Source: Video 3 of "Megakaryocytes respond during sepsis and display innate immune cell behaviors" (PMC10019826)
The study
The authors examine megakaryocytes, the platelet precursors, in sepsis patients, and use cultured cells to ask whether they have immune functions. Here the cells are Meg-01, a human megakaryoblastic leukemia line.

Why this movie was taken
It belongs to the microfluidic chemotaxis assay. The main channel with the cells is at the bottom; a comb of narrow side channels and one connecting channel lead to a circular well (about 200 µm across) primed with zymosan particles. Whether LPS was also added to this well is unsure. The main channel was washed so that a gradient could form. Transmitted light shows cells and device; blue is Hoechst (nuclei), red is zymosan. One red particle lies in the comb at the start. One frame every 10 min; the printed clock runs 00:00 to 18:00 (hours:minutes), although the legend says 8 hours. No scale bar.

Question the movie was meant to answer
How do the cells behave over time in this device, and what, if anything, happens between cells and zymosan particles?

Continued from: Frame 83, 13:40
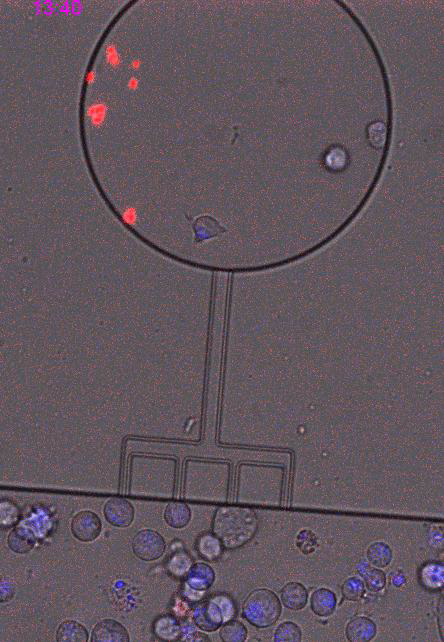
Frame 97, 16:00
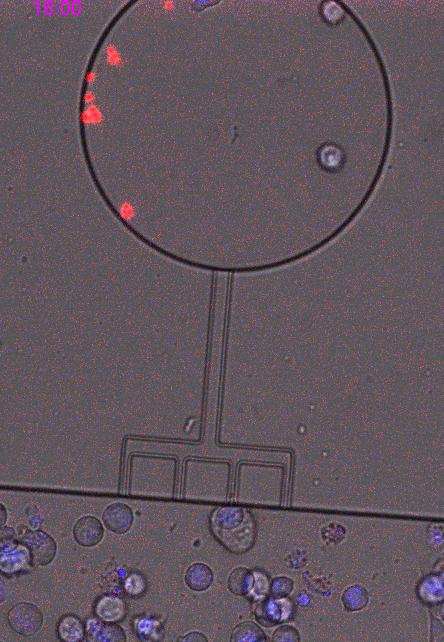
The former carrier Meg-01 cell has again reached the zymosan and this time dislodged a particle without keeping it, so retention, not access, still looks limiting. It moved about 60 µm in 20 min, met the largest clump at 14:20 and by 14:30 lay elongated between the two largest clumps. At 14:40 it rounded up against a small particle that had kept its place since the start; the particle shifted about 10 µm toward the largest clump, came free and went on moving after the cell had left it. The cell therefore probably broke its hold on the surface. It roamed there until 15:10, then left past another small particle. All six zymosan bodies remain outside cells. Repeated return suggests local attraction, but roaming is not excluded. The dropped particle, still for about three hours, then shifted about 17 µm along the wall and back, so I should weaken the idea that it stuck there firmly.

A second cell crept up the opposite wall at about 2 µm/min, while the third stayed round and refractile, probably poorly attached.

By 15:30 a small nucleated cell seen beside the largest one at 15:20 lay within its outline, and a thin process entered the third channel by 15:40; overlap remains likelier than emperipolesis. The largest cell itself showed little Hoechst signal before this, which weakens my polyploidy guess. More ragged, Hoechst-positive fragments suggest continuing death. No nucleus has entered the comb.

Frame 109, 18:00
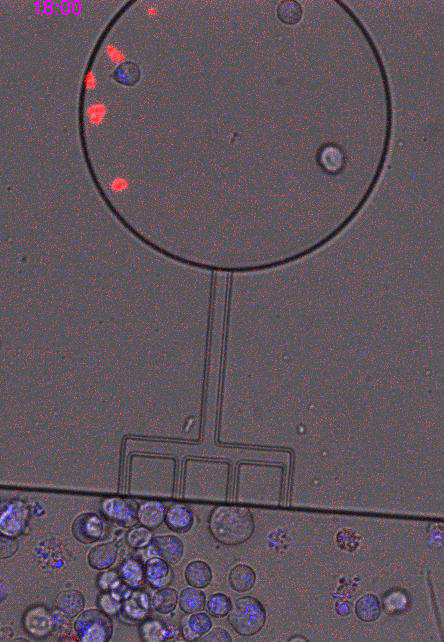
A Meg-01 cell, probably the former carrier, has returned to the zymosan after leaving view and again shows no lasting uptake. A pointed cell reappeared by 17:00, moved about 40 µm in 20 min and met the upper clump. It squeezed between this clump and the wall particles by 17:40, then backed off about 17 µm by 18:00, with a short process still pointing toward the wall. Six zymosan bodies became five, but not by ingestion: the loose small one had already settled against a wall particle by 17:10, before the cell reached them, and no zymosan signal lies inside the cell. Repeated contact without retention suggests weak binding or a failure to complete the phagocytic cup.

In the main channel, cells piled up beneath the left comb openings, most densely by 18:00. Mutual adhesion, a shared cue or drift could gather them, but none entered. The small cell over the largest one had separated by 17:00, favouring overlap over emperipolesis. Overall, this shows migration, one transient probable engulfment and prolonged tethering, without retained uptake or proven chemotaxis.

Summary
Meg-01 cells combine a deformable cortex, intermittent polarity and a poor hold on zymosan. Early on they mostly jostled and probed. One pushed a thin process into the comb at 01:10 and withdrew it by 01:20. Three cells then crossed, nucleus included. The first was in the connecting channel at 02:30 and in the well by about 03:20. As it left, processes filled the comb between 03:30 and 03:50, and two of these led whole cells through: the second cell picked up the stray zymosan and brought it to the well by 04:40, and the third arrived by 06:40. No later cell completed entry.

In the well, cells alternated between rounding and crawling, often at 2–4 µm/min and up to about 5, probably by amoeboid movement. The carrier's outline enclosed its particle in most frames from 04:50 to 06:20. The particle re-emerged by 06:30 and stayed tethered outside until 11:20; by 11:30 the cell had released it. The cell repeatedly met other zymosan without keeping it (07:10, 08:30, 11:00, 12:00, 14:20, 17:20–17:40), though at 14:40 it probably dislodged a particle that had been still for over 14 hours. Meanwhile ragged, Hoechst-positive remains accumulated in the main channel, probably from dying cells, and living cells crowded below the comb.

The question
The movie answers it partly. It clearly shows that a few Meg-01 cells can squeeze through narrow channels, reach the well and roam there (02:30–06:40, then to 18:00). It also shows one cell carrying zymosan for about seven hours. For the first part of that time the particle looked engulfed, then it was outside and merely tethered. So transient engulfment is probable, but a sealed phagosome is not shown, a particle lying above or below the cell is not excluded, and no uptake lasted. Chemotaxis is unproven: only three cells crossed, the gradient is invisible, two of them stayed away from the free zymosan, and this movie has no zymosan-free control. Repeated returns permit local attraction, but so does random roaming in a closed well. Identities across 10-min gaps are probable, not certain.

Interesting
1. Recruitment came as a burst: all three successful crossings were under way by 03:50, and later processes (07:30–07:50, 11:30–12:10, 15:40) withdrew. A fading gradient, an early flow pulse or a small motile subpopulation could explain this. In the study's movie with LPS and zymosan, cells were still crossing in its last third, so the cells need not lose the ability. I am confident of the timing, not the cause. Fluorescent dextran could report the gradient and tracer beads the flow, with empty-well controls.

2. The carrier enclosed its particle, then let it out beside a small rounded body. A phagosome may have opened, or a cup may never have sealed; the re-emergence is likely, the mechanism a guess. Macrophages can expel live Candida without lysis (PMC3430864), but rarely, and zymosan is not alive. LifeAct imaging, optical sections, dectin-1 or TLR2 blockade, and a pH-sensitive zymosan dye with outside quenching would separate binding, cup and phagosome.

3. The largest cell stayed at the comb wall, apparently never entering, while smaller cells crossed. Cell or nuclear size may limit migration, but later its Hoechst signal was near background, so it is no clear example of a polyploid cell. Phagocytic capacity has been assigned to low-ploidy megakaryocytes in other work (PMC12653910). Confidence is low: this is one cell. DNA content, lamin A/C levels and different channel widths could test this.

